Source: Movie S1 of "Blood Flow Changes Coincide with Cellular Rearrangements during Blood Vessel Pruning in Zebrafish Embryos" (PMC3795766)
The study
The authors film blood vessels in the eye region of living zebrafish embryos to learn how a newly formed vessel network is remodelled, what individual endothelial cells (the cells forming the vessel wall) do, and whether blood flow plays a part.

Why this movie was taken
It is the basic description of early eye vessel development in untreated embryos, Tg(kdrl:Hsa.HRAS-mCherry)s916; Tg(fli1a:nEGFP)y7. Red marks endothelial cell membranes; white marks endothelial cell nuclei. Single panel, frontal view, with both sides of the head visible. Embryos were anaesthetised, mounted in agarose and imaged as confocal stacks with a 20x objective. Stacks were taken every 15 min from 32 to 48 hours post fertilization (hpf). The file has 51 frames, fewer than that schedule implies, and no clock is visible, so the exact time of each frame is unsure. Added arrows point to the Nasal Ciliary Artery (NCA); added arrowheads point to part of the Cranial Division of the Internal Carotid Artery (CrDI). Scale bar 40 µm.

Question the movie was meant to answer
How does the arrangement of vessels in the eye region change over this period, and is it similar on both sides?

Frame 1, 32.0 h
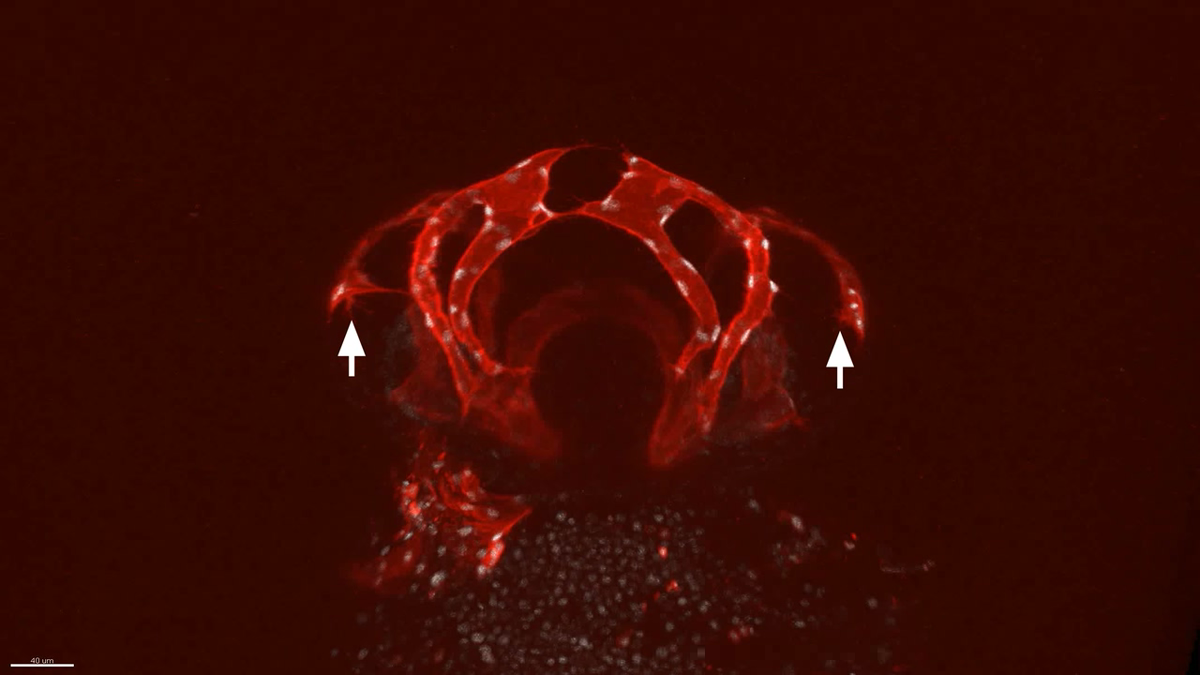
The system is the paired early vessel network around the two eyes and forebrain. Endothelial cells form its walls: HRAS-mCherry outlines their membranes and nuclear EGFP lets individual cells be counted and followed. In zebrafish, the CrDI is a branch of the internal carotid that runs up to a dorsal head vein, and the NCA arises from the dorsal ciliary vein over the eye and grows to meet the CrDI (PMC5405983, PMC4406013). Such networks grow by sprouting, in which tip cells extend filopodia, meet other vessels, fuse and open a lumen. They are then refined by stabilising some connections and removing others, often in association with differences in flow. The movie asks how this layout changes, and whether left and right follow the same plan.

At this point the network is still being assembled. On each side, broad vessels with bright walls and spaced nuclei arch toward the dorsal midline, probably already with lumens, though blood flow itself is unlabelled. Below the midline avascular gap a slender strand links the two sides; above it, fine processes face each other without a clear bridge. Each NCA (arrows) leaves the lateral end of a thin dorsal limb, probably the dorsal ciliary vein, and points back toward the CrDI. On one side a fine process already reaches the CrDI wall, at least in projection, beside a second cluster of short filopodia. The other NCA has only short processes, but the CrDI opposite bears a small spur with a nucleus. The plan is bilateral but not perfectly synchronous.

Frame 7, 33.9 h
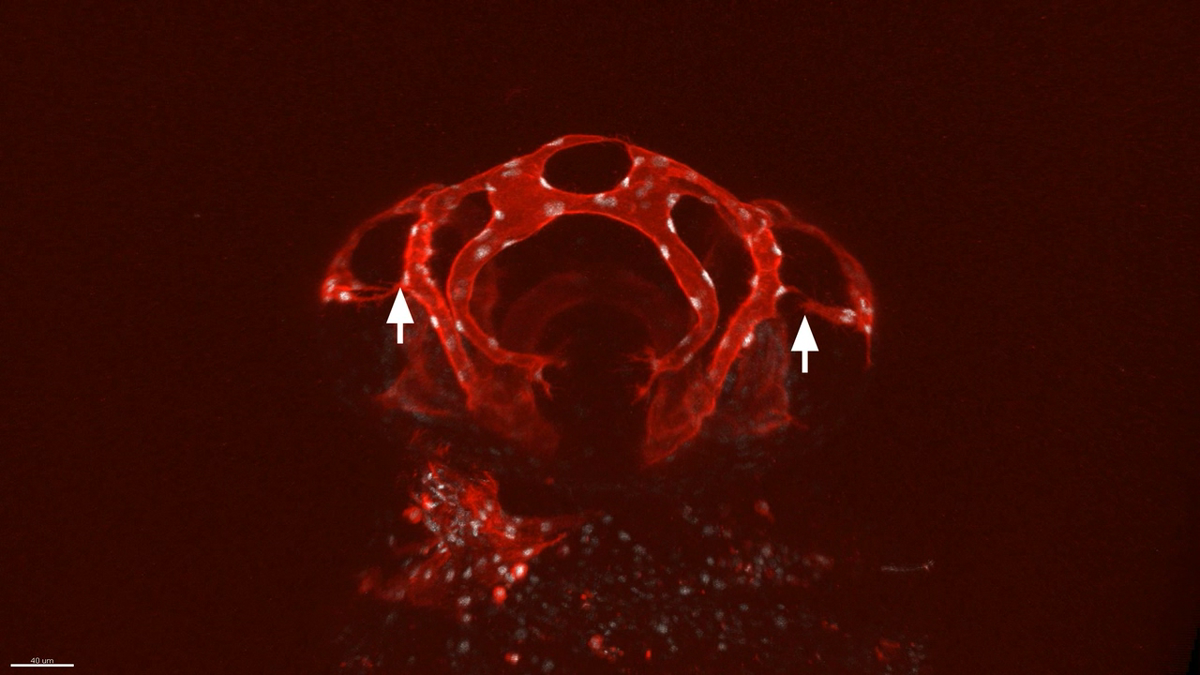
Both NCAs are now making first contact with the CrDI, and on both sides fine processes lead the way. On the side that led, the first process keeps its early touch while a second filopodia-bearing strand grows in below it and reaches the CrDI by about 33.3 h; the two then converge on one contact that persists. This suggests early anastomosis, although an open lumen or flow cannot be inferred. On the opposite side the CrDI is an active partner: its nucleated spur sends long filopodia toward the NCA, whose own filopodia appear to touch them by about 32.6 h. These links are at first hair-thin and changeable. By 33.6 h a continuous strand joins spur and NCA, and by 33.9 h a fainter second process reaches toward the CrDI below it. The two partners therefore contribute together, and the asymmetry is mainly one of timing; contacts are judged in projection.

At the dorsal midline, facing processes close the upper bridge by about 33.6 h, so endothelial cells now form a continuous ring around the avascular gap, with a broader lower bridge. Deeper, the inner vessels of both sides send filopodia-bearing sprouts toward the midline. They remain apart, probably guided by local VEGF, which is not labelled here.

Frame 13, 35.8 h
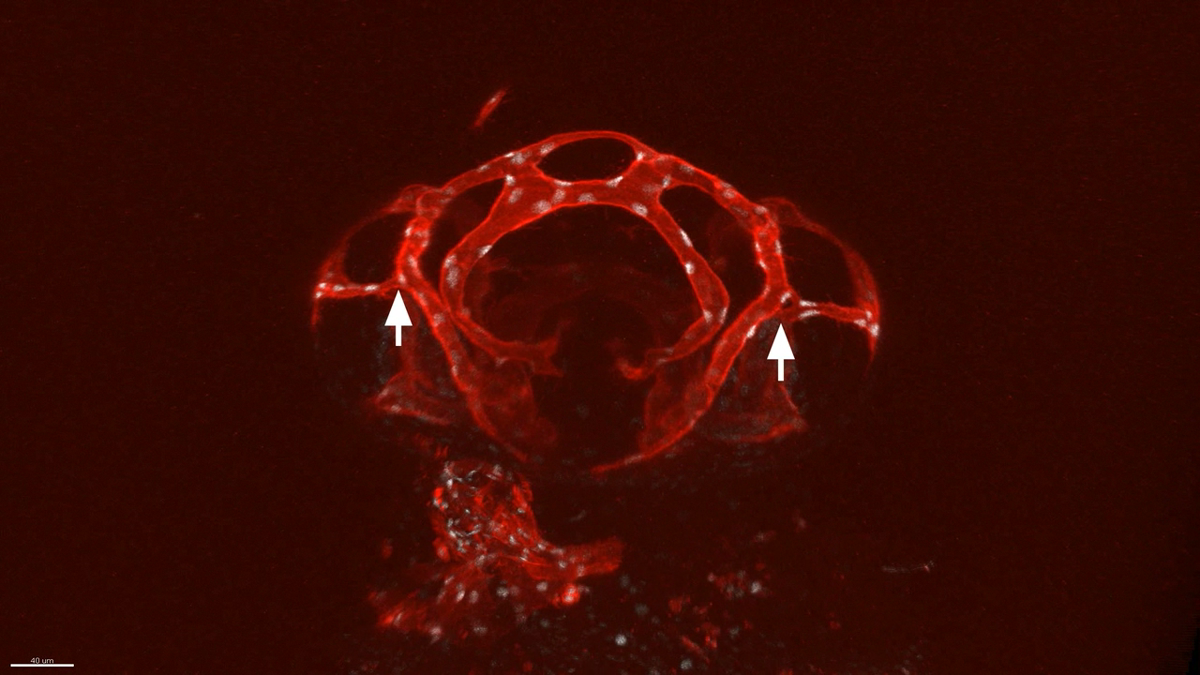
Both NCAs are now firmly joined to the CrDI, so the side that lagged has caught up and the plan looks bilateral with an offset of roughly one to two hours. On the late side, the upper strand from the CrDI spur and a lower strand from the NCA enclose a small round gap from about 34.2 h. The lower strand then thickens, becoming a broad attachment by 34.9 h, while the gap shrinks between the two. This double attachment suggests that endothelial cells fused at two neighbouring points. On the leading side, the paired strands have consolidated into one bright cord. Nuclei lie along both connections, so whole endothelial cells, not just filopodia, probably now build them; perfusion remains unproven.

At the dorsal midline, the broad endothelial sheets narrow into more distinct tubes. The openings between the CrDI and the inner vessels widen, whereas the midline gap itself shrinks by about one seventh, probably by cell rearrangement and changing head shape. The inner sprouts keep remodelling their filopodia but make little net progress, and one tip becomes blunter. More ventrally, an outer vessel shows a lengthening medial extension, either true growth or a vessel entering the imaged volume as the head changes shape.

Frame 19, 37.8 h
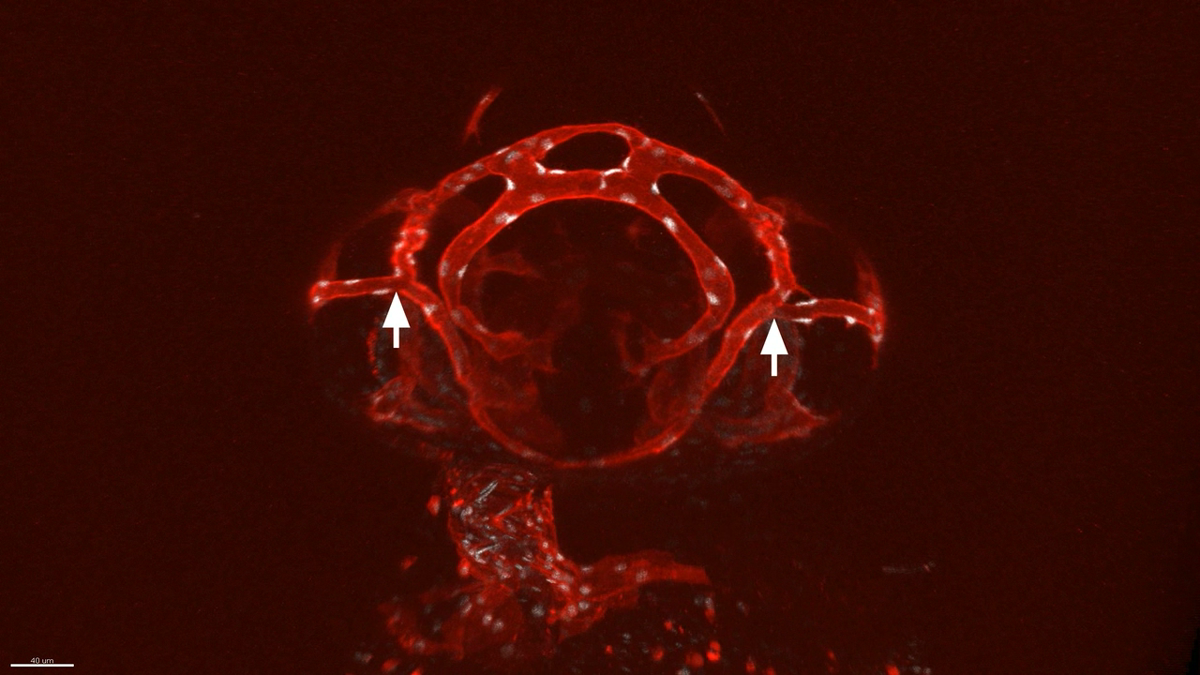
The NCAs are maturing from contacts into tubes. On both sides the thin cord has widened and now shows two membrane walls around a paler core with nuclei along the edges, which suggests a lumen is opening. The late side still keeps a thin accessory strand beside its main connection, fitting the double attachment proposed earlier. The CrDI segment just dorsal to each NCA junction looks narrower and more uneven than the smooth stretch ventral to it, perhaps because the new route is beginning to redistribute flow. The streaked endocardial nuclei fit a beating heart, but flow itself is not shown.

Ventrally, the outer vessels of the two sides approach each other and form a continuous arc across the midline by about 36.8 h, which then persists. This may be anastomosis, but the smooth tips lack obvious filopodia, so a pre-existing vessel entering the imaged volume remains possible. The inner sprouts extend and withdraw thin processes without meeting.

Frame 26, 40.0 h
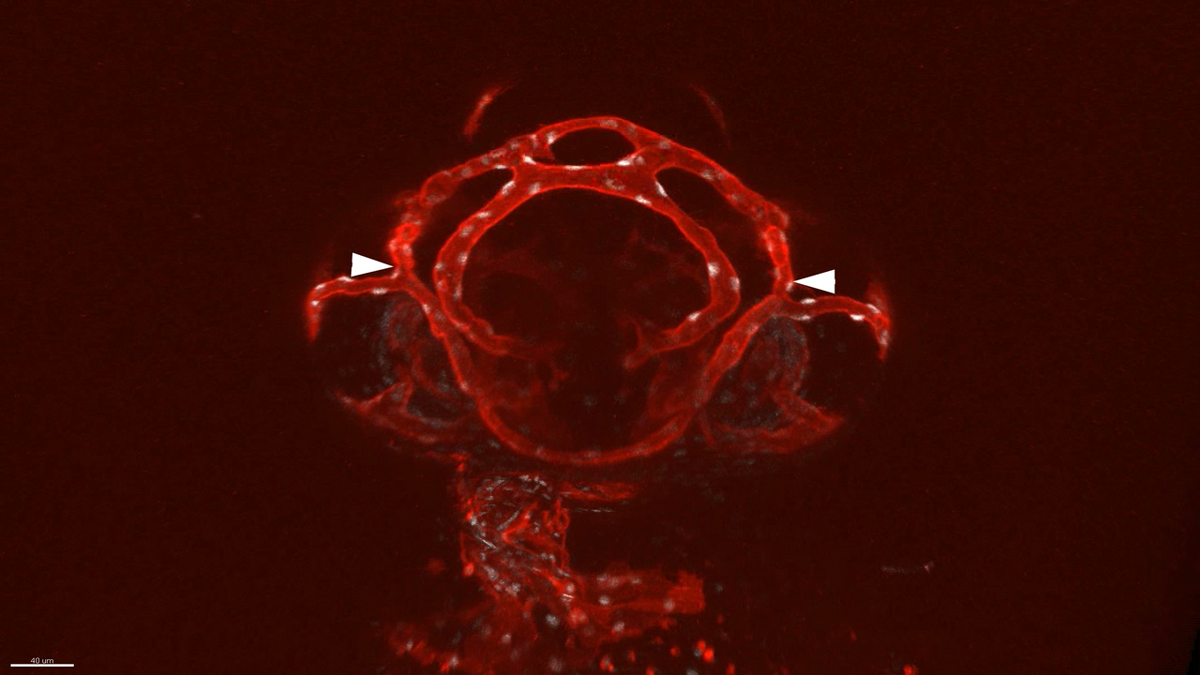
The two CrDI segments just dorsal to the NCA junctions (arrowheads) are now the main site of change, and they change on both sides. Each was tortuous and uneven. By 40.0 h its lower end is slimmer, with bright membranes packed closer together, while the CrDI ventral to the junction stays a smooth, open tube. On the late side the segment narrows from about 14 to 11-12 µm over this interval, whereas the ventral CrDI holds near 15 µm. This suggests the lumen is narrowing or collapsing, probably because blood now takes the NCA route and flow through this segment drops; flow is not labelled, so active constriction or cell rearrangement remains possible. The segment is still continuous, so it has not been lost.

The NCAs persist as two-walled tubes with nuclei along them. On the late side the double attachment is still resolving: the small gap remains, and the upper accessory strand has thinned to a faint thread while the lower connection carries the tube. The dorsal limbs that run over the eyes fade on both sides without visibly breaking, probably because they leave the imaged volume. The ventral arc has thickened and begins to show two walls. The inner vessels become more clearly tubular near their tips, but still do not meet.

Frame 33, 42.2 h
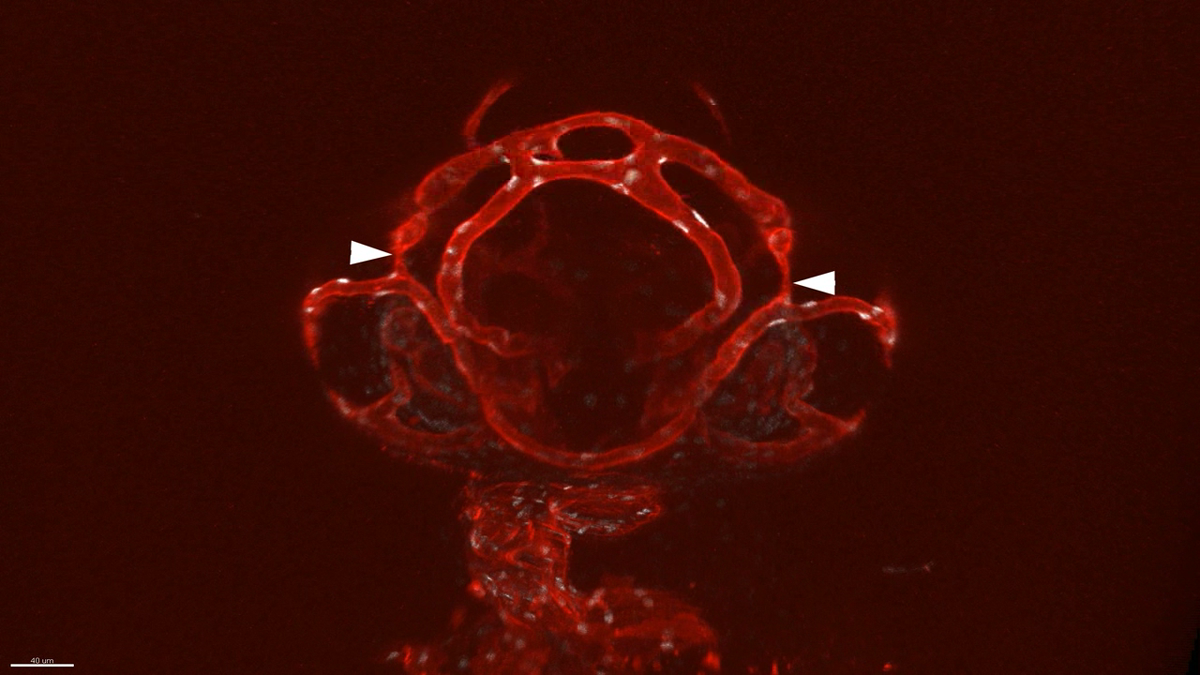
The CrDI segments between the NCA junctions and the dorsal vessels are now being pruned on both sides. Each has thinned from a narrow tube to a slender strand with no resolvable pale core, most clearly by 41.9 to 42.2 h. Just dorsal to it, endothelium is gathered into a rounded bulge with a pale centre, which may be a remaining pocket of lumen; on the leading side a second, narrow neck separates this bulge from the dorsal vessel. This strengthens the earlier reading of lumen collapse. Cells are probably leaving in both directions rather than dying in place: on the late side, the nucleus at the base of the segment shifts about 8 µm ventrally into the junction by 42.2 h, while other nuclei lie in the bulge. Dorsal nuclei become too dim to follow. Both segments still connect, so regression is incomplete.

The late side's accessory NCA strand is gone by about 41.3 h, leaving one attachment. The NCAs and ventral CrDI form a smooth, open-looking path toward the eyes, which fits flow favouring that route, although flow is unlabelled. The ventral arc is now a clear two-walled tube. On the leading eye, the lateral end of the NCA grows ventrally toward a vessel rising from below. The inner vessels still do not meet.

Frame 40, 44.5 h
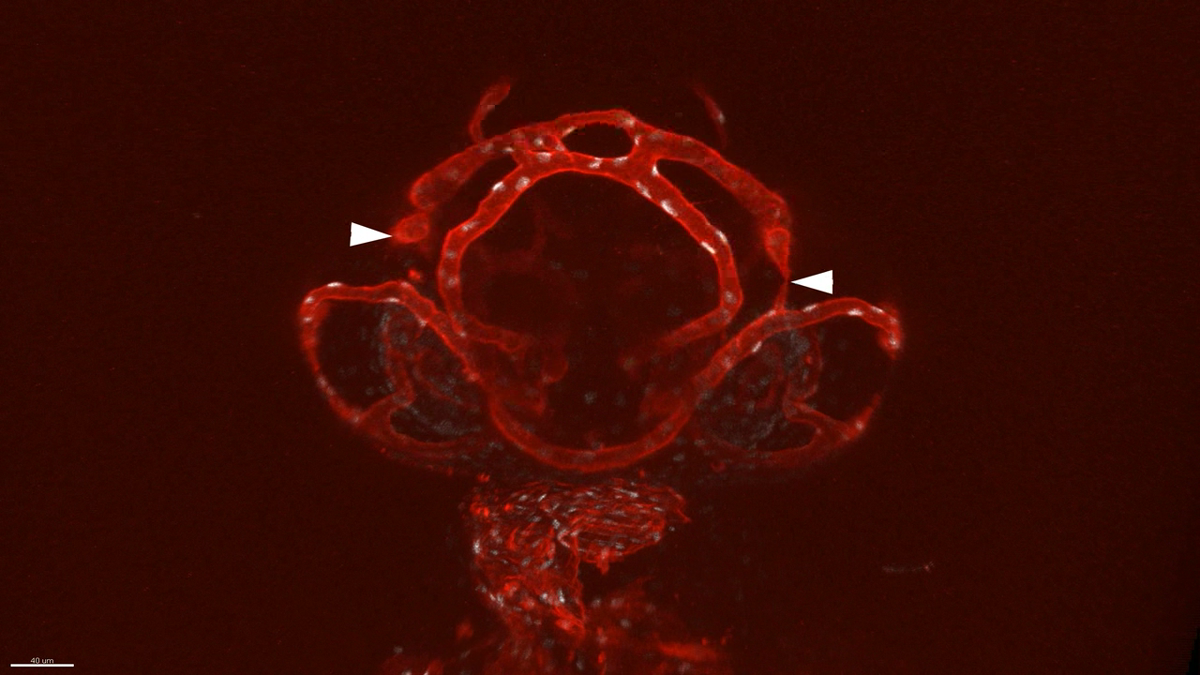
Pruning is now complete on one side: the CrDI has disconnected from its NCA junction, while its counterpart still hangs on by a thread. The first thread is last seen intact around 42.9 h and is broken by 43.5 h. The dorsal end then persists as a rounded, blind stump, and the short spike on the junction flattens, as expected if endothelial membrane is drawn back into both neighbouring vessels. A brighter mCherry-positive body then appears in the emptied gap at 43.8 h and changes shape and place by 44.5 h. It is larger than the lost thread, so it is probably debris or a passing cell rather than a process left behind. On the other side, the bulge has lengthened into a taper that narrows to the thread, consistent with cells moving dorsally before release. Slow thinning followed by rapid separation suggests that the last contact breaks only after the lumen has collapsed.

The system is also building while it prunes. On the leading eye, the ventrally growing end of the NCA meets the vessel rising from below, and the two form a continuous arc by about 44.2 h. This probably completes the front part of the ring vessel around the lens (PMC4406013). The other eye still has a wide gap. The NCAs and ventral CrDI remain smooth, open-looking tubes. The inner vessels still do not meet.

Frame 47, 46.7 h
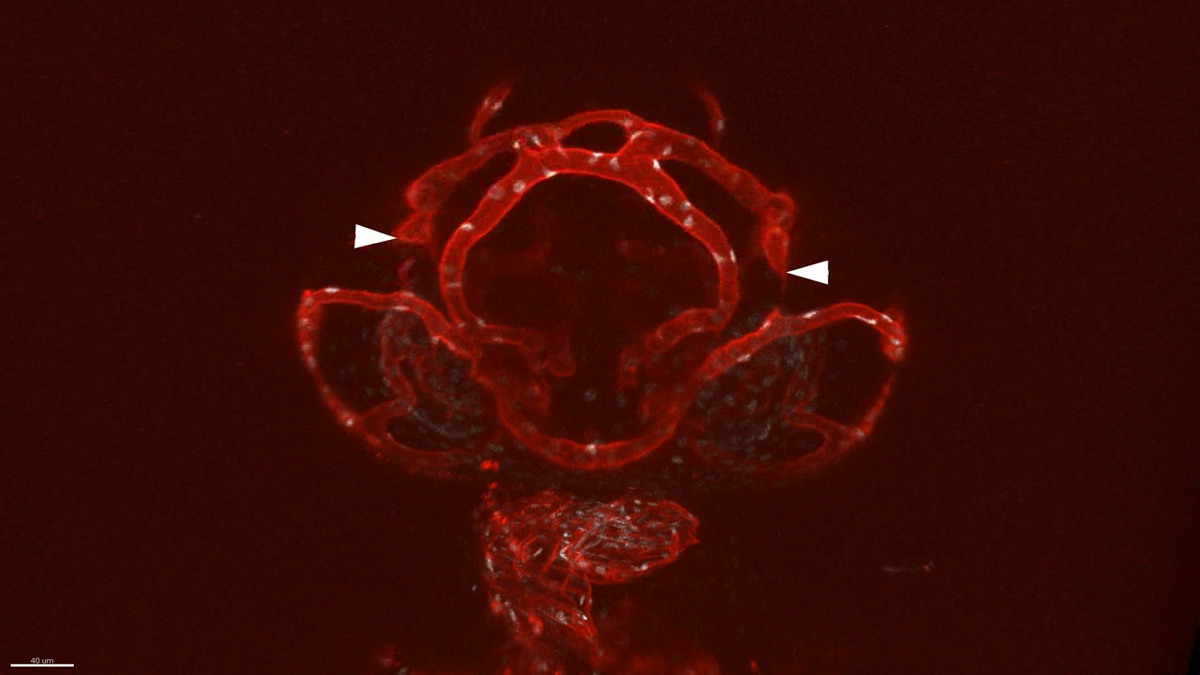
The second CrDI segment is now also letting go, so pruning is bilateral, with the late side about three hours behind. Its connecting thread is continuous through 45.4 h, then grows finer and beaded. By 46.7 h only a trace, if anything, bridges the gap; a last process too thin to resolve could remain. The thread gives way along its length, leaving a tapered dorsal stump and a small membrane spike on the NCA junction. Endothelial membrane is therefore probably withdrawing into both neighbouring vessels.

On the side that separated first, the rounded stump becomes angular and its narrow neck to the dorsal vessel broadens, so its cells are still changing shape and are probably being taken back into that vessel; it does not reattach. The bright body beside the junction is gone by 45.1 h and the gap stays empty until a faint new streak appears at 46.7 h.

The late eye now repeats the assembly step: its ventral vessel grows as a thin extension toward the blunt lateral end of the NCA, and by 46.7 h they nearly meet. The NCAs and ventral CrDI remain smooth, open-looking tubes. The inner vessels now show clearer, ventrally hooked ends on both sides, through growth or better visibility; they still do not meet at the midline.

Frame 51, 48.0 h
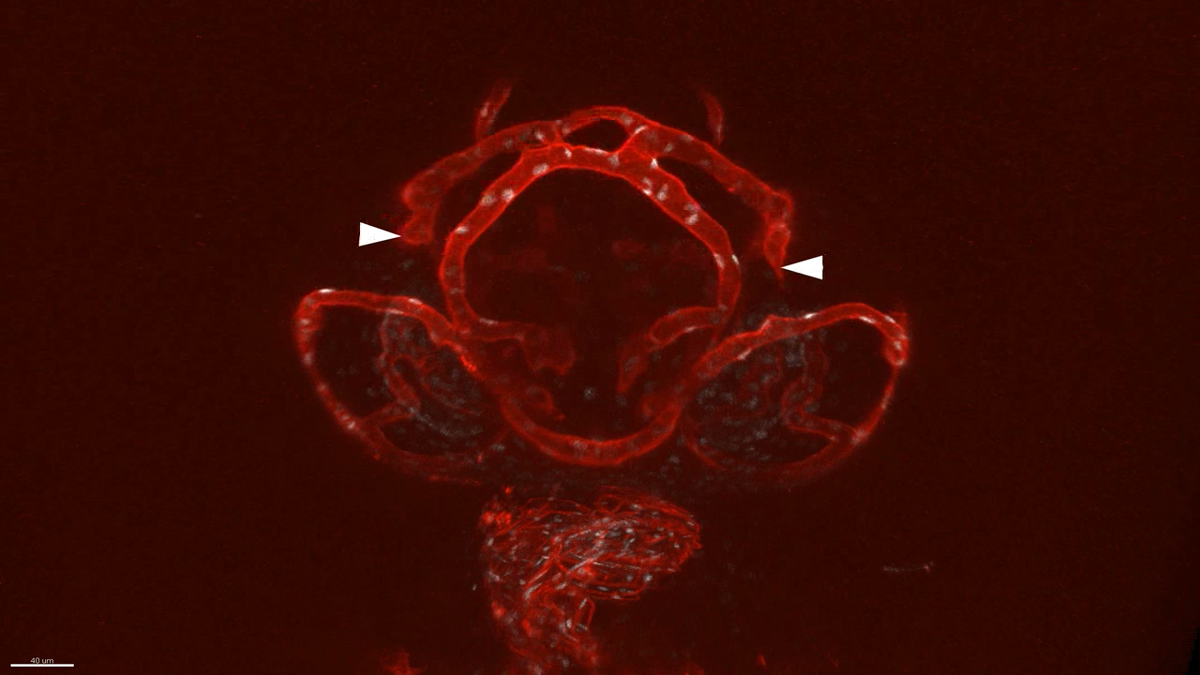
Pruning has left the CrDI interrupted on both sides, and nothing reconnects: the endothelium is now tidying the broken ends. On the side that separated first, the pointed stump rounds into a blunter end by 48.0 h. Its counterpart still tapers to a fine tip, and the facing spike on the NCA junction persists as a small bump, so that side is probably following the same course later. The NCAs and ventral CrDI remain smooth, open-looking tubes, consistent with a bilateral handover to the NCA route, although flow remains unmeasured.

The late eye closes its own arc: the ventral extension reaches the lateral end of the NCA at about 47.0 h and the link persists and brightens to 48.0 h. Both NCAs now continue into a vessel curving around the front of the eye, so removal of one connection and addition of another have run in parallel, each roughly three hours later on this side.

A compact mCherry-bright body appears farther laterally in the early gap at 47.0 h, another lies on the NCA at 47.4 h, and the gap then clears. These may be detached debris, perhaps carried by a macrophage, but similar bodies come and go within the eyes, so they cannot be tied to the pruned segment.

The inner vessels show broader, lobed ends, especially on one side, but still do not meet.

